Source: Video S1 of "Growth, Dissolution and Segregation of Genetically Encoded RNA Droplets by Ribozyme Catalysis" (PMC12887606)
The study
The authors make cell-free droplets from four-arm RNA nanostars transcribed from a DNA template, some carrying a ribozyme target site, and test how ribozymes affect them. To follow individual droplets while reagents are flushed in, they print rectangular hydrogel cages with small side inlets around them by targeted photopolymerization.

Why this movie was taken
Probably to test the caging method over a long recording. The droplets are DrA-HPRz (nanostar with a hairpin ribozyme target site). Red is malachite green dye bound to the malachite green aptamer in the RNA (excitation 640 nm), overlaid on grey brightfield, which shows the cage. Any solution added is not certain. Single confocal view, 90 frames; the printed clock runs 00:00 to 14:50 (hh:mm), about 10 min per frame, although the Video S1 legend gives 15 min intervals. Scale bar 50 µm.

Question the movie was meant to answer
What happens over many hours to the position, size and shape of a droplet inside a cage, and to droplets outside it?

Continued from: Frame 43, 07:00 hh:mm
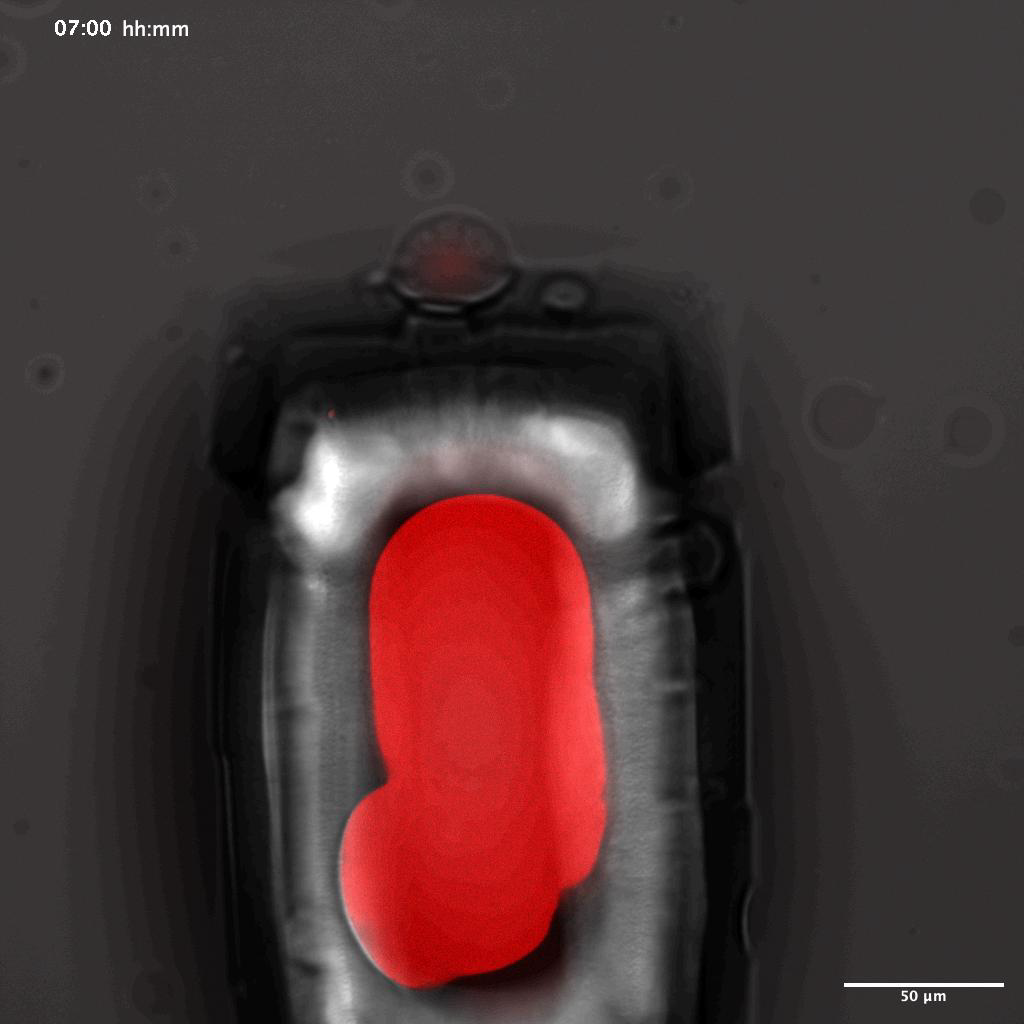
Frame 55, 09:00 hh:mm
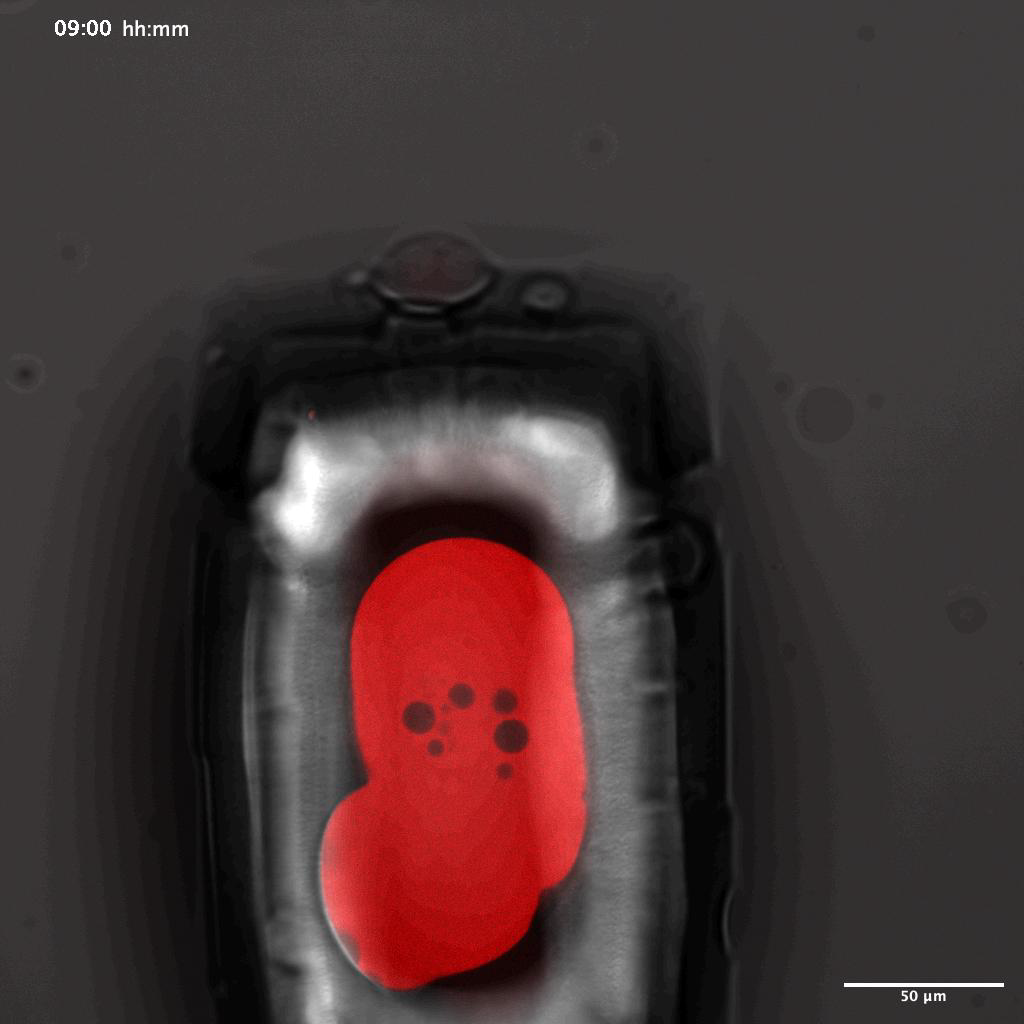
The caged condensate is losing RNA, most visibly at its free end. Its tip draws back steadily at about 6 to 7 µm per hour, shortening it from about 155 to 141 µm, while the upper part stays about 70 µm wide and the whole about 84 µm. Retreat without widening means rounding alone cannot explain the shortening. The dark space left behind is the empty chamber, which looked equally dark before the condensate filled it, now carrying a faint, fairly even malachite green haze. That fits dissolved, dye-bound RNA in the fluid better than dense RNA lying just out of section.

Dilute pockets return from 07:40, enlarge to about 11 µm and spread into a loose ring, forming deep inside rather than at the tip. Their growth beside a shrinking network fits the behaviour of enzyme-cut DNA nanostar droplets, where cleavage fragments swell the vacuoles osmotically (PMC10275875), so hairpin ribozyme cutting is the favoured explanation. Base and notches hold apart from a small dilute patch that opens between RNA and gel at the basal lobe at about 07:10 and closes within the hour.

The end-wall droplet, seated in a shallow cup of gel, falls from about 30 to 22 µm high and nearly loses malachite green signal. Its small rim bodies give way to two large ones, so it is probably vacuolating and dissolving too. With the largest condensate shrinking as well, ripening alone fits poorly.

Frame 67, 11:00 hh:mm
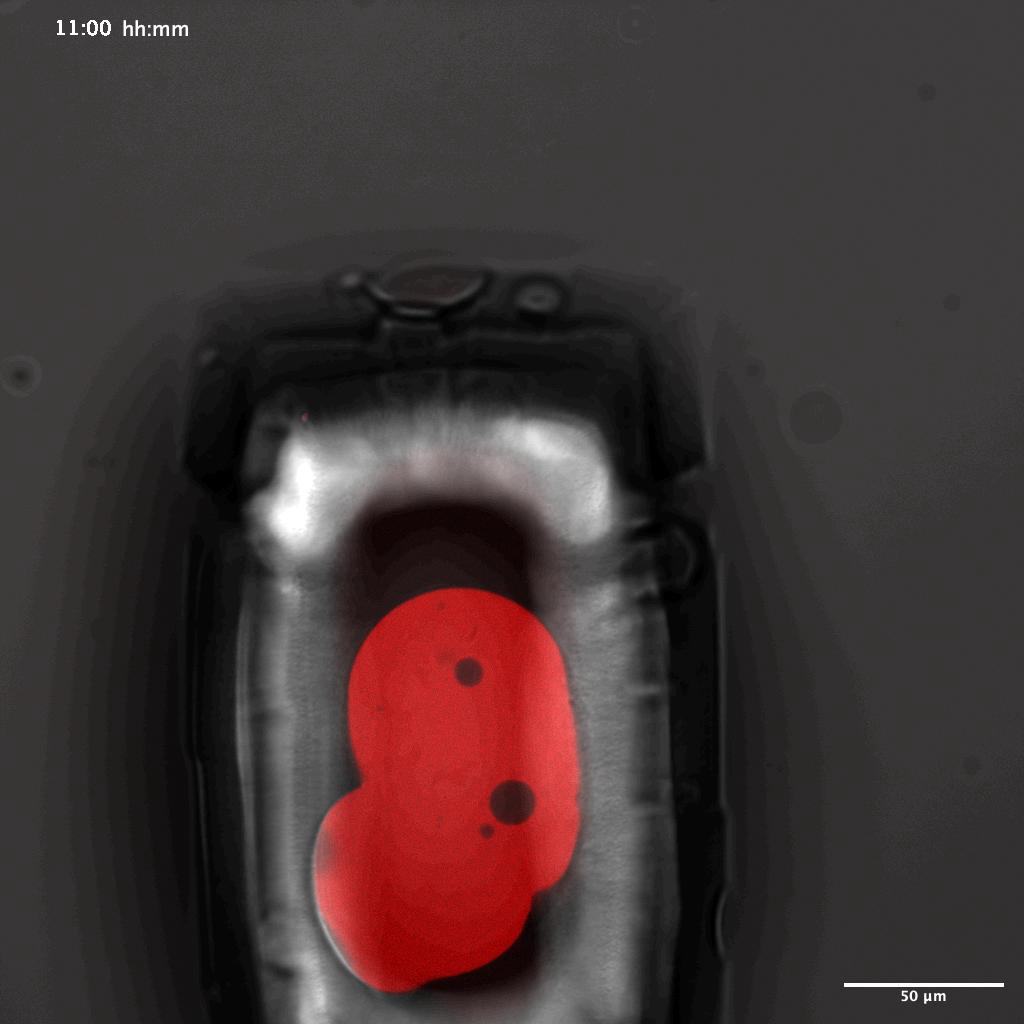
The condensate keeps losing RNA at its free end while dilute pockets turn over inside it. Its tip retreats at about the earlier pace, roughly 7 µm per hour, shortening the body from about 141 to 126 µm. Maximum width stays near 84 µm, and the notches hold. The emptied chamber beyond the tip carries a weak malachite green haze that is about equally strong close to the tip and 40 µm away, which favours dissolved RNA filling the fluid over a thin layer of condensate left behind.

By 09:10 to 09:20 two neighbouring pockets have given way to one about 15 µm wide, probably by coalescence; it blurs by 09:40 and has left the section by 10:10. New pockets meanwhile appear near the tip. By 11:00 the main pockets are one near the tip and another, about 14 µm wide, deeper inside. A dilute blister up to about 20 µm long also opens between the RNA and the gel along the basal lobe, clearest from 09:30 to 10:10, and has closed by 11:00. Such pockets may drain along the gel, float out of the section or vent. The turnover favours continuing cleavage and internal demixing over leftovers from fusion.

The end-wall droplet flattens from about 22 to 15 µm high, nearly dye-free. The gel cup beneath it keeps its width, and by 11:00 one edge of the droplet has begun to slip inward from the cup's rim.

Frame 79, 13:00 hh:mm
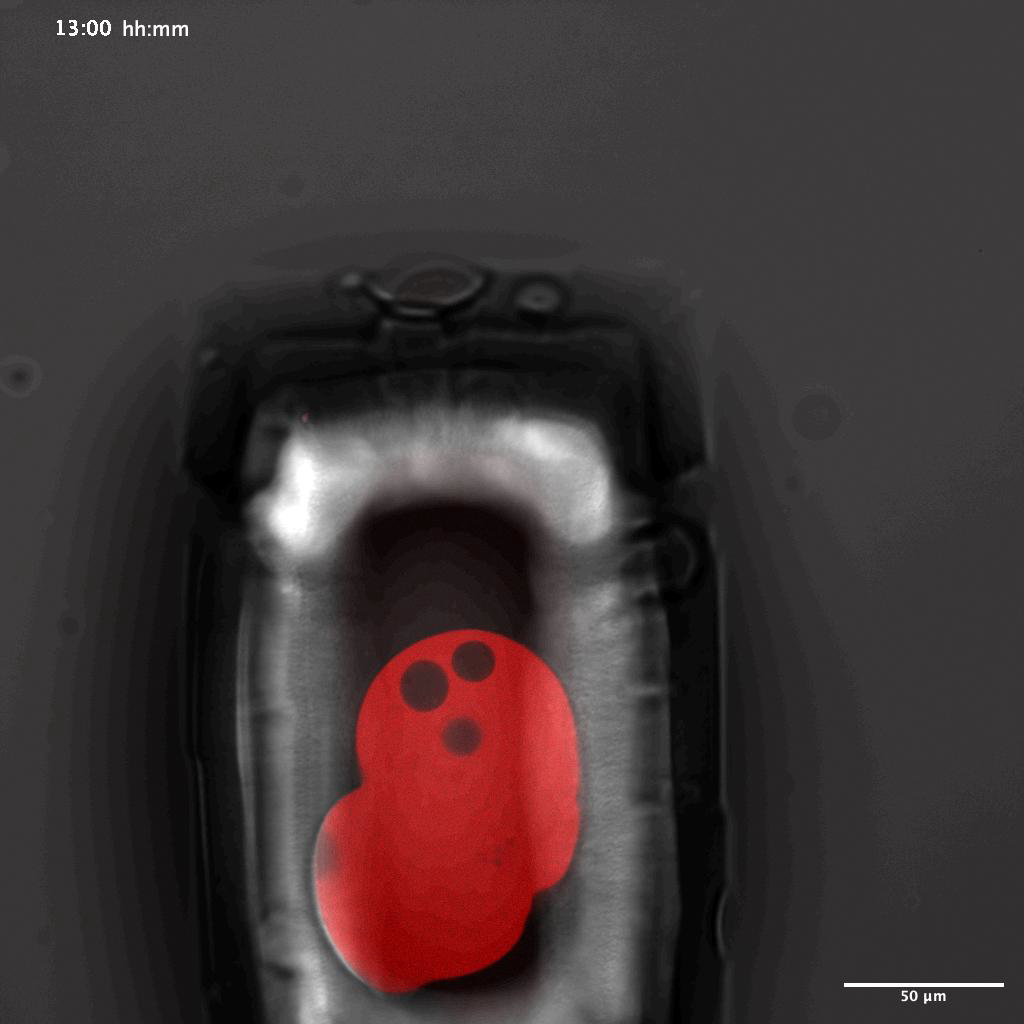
The condensate keeps losing RNA at the free end while dilute pockets form and turn over inside. Its tip retreats about 13 µm, slightly slower in the second hour, shortening the body from about 126 to 113 µm. The rounded upper part, side notch and base hold. Malachite green signal falls gently, by less than a tenth, continuing the earlier slow decline. The remaining RNA therefore still forms a dense phase, which shrinks mainly by retreat of its surface rather than by thinning everywhere. The haze in the emptied chamber weakens too, as if released RNA were now being diluted or cut faster than it is replaced.

The deep pocket blurs from 11:40 and has almost gone by 12:20, leaving tiny ones nearby. Near the tip, specks give way to a pocket that reaches about 16 µm. Beside it, two small pockets at 12:40 are a single elongated one at 12:50 that has rounded to about 13 µm by 13:00. Coalescence followed by relaxation under surface tension shows that the network around them still flows. Continuing ribozyme cleavage would supply such pockets, with hydrolysis as an alternative, though movement through the section contributes.

The end-wall remnant persists, nearly dye-free. Its dome draws in within the gel cup, leaving part of the cup bare, so it is not pinned all round.

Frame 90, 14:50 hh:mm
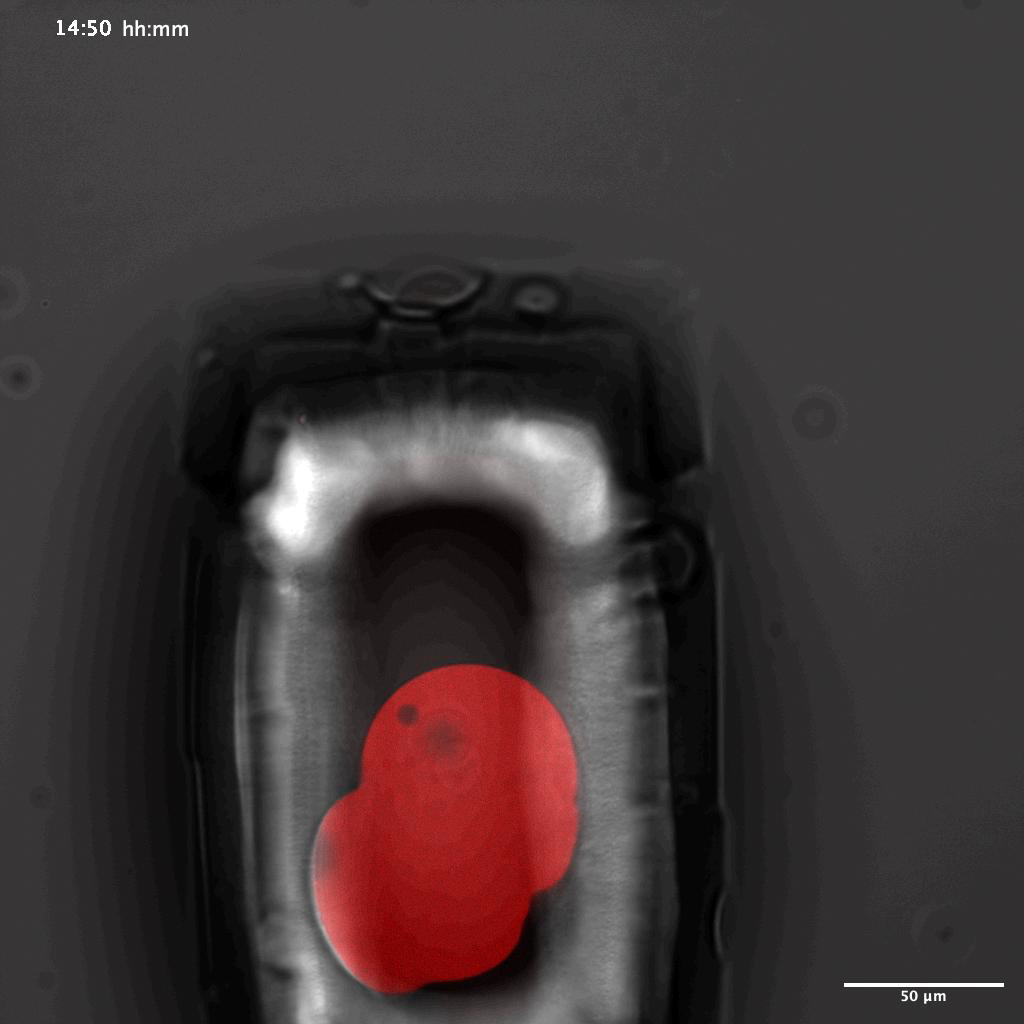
The condensate goes on losing RNA, still mainly at the free end. Its tip retreats another 11 µm or so at close to the earlier pace, shortening the body from about 113 to 103 µm, while the side notch, base and nearly 84 µm width hold. The end stays smoothly domed, so the network there probably still flows.

Dilute pockets keep turning over. The three large ones blur in place, two fading almost completely and the biggest persisting as a faint smudge, which fits movement out of section better than sudden venting. Small sharp pockets appear at the shoulder by 13:40; two at 14:00 give way to one by 14:30, probably by coalescence, and it then looks slightly smaller. The end-wall remnant sinks further and narrows to roughly 22 µm within its gel cup.

Over the whole recording, the cage kept the condensate in place while free droplets drifted away, but it did not preserve size: the droplet grew to about 163 µm long, then shrank. Growth followed by vacuolated shrinkage is what a mix making both nanostars and hairpin ribozyme should produce, first by supply and then by cleavage. The paper's caged control without these features shrinks too, but only by about 0.2 µm of radius per hour against 6 to 7 µm per hour of tip retreat here. Cleavage is therefore the best explanation, with a slower background loss probably included.

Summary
This cell-free condensate is built from transcribed four-arm RNA nanostars that bind one another reversibly, so the network flows and fuses. Malachite green bound to its aptamer reports dense RNA. The movie is probably the replicate with an added mix transcribing both nanostars and the hairpin ribozyme that cuts them: it grows, then shrinks, and the 22 h caging test is a separate file. The 10 min clock does not match that replicate's legend, so this is not certain.

From 00:00 to 02:10 the caged droplet brightens and grows from about 68 to 100 µm long while tiny droplets appear around it, probably because new RNA condenses; dye uptake adds to the brightening. Gel seems to limit its width to about 84 µm, so it lengthens into the open chamber. It fuses with neighbours around 02:50 and 04:10, and surface tension smooths it into a body about 163 µm long by 05:40.

Loss then overtakes supply. Sectioned area peaks near 05:10, the free tip retreats at 6 to 7 µm per hour, and length falls to 141 µm by 09:00 and 103 µm by 14:50. Dilute vacuoles form, merge and leave the section, dye signal declines, and a faint signal appears in the surrounding fluid. Cleavage by ribozyme made in place explains this best, though nothing here reports cutting directly.

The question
The cage holds its droplet in place at 00:00, 05:40 and 14:50, although the whole cage shifts in view. It does not preserve size or shape, because RNA and reagents still exchange. The droplet goes from near-circular (00:00) to lobed (02:10) to elongated (05:40), then shortens (09:00, 14:50), and it fuses with droplets inside the chamber.

Outside, free droplets fuse by 01:30, and several drift out of view by 05:40. The end-wall droplet grows by 02:10, then dims and shrinks to a nearly dye-free remnant in its gel cup.

The paper's caging control helps: its droplet shows no growth phase beyond about 1 µm and no vacuoles, and shrinks slowly, from about 30 to 22 µm across in 22 h. It is much smaller and brighter than this one, so it is an imperfect match. One optical section cannot give volumes.

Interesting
Vacuoles appear by 05:40 as growth ends, clear by 06:30, then return larger as the droplet shrinks (09:00). The paper's other hairpin ribozyme movies show them too, and enzyme-cut DNA nanostar droplets show similar cycles (PMC10275875). I am fairly confident that they mark cleavage, less sure whether each one vents or leaves the section. Z-stacks plus inactive-ribozyme and uncleavable-target controls would test this.

The caged droplet retreats almost only at its free end, while its gel-side outline keeps nearly its earlier shape for hours. Gel may hold the surface or slow exchange there; dilute blisters briefly open along it between 09:00 and 11:00, so the hold is incomplete. Varying gel chemistry and cage width would separate adhesion from blocked exchange.

The end-wall droplet, fully outside the chamber, also fills with round, vacuole-like bodies (05:40 to 09:00) and dissolves. By 14:50 its dome has drawn in within a gel cup that keeps its width, so it is not a fully pinned droplet. An RNA label independent of the aptamer, with volume imaging, would separate dissolution from dye loss.

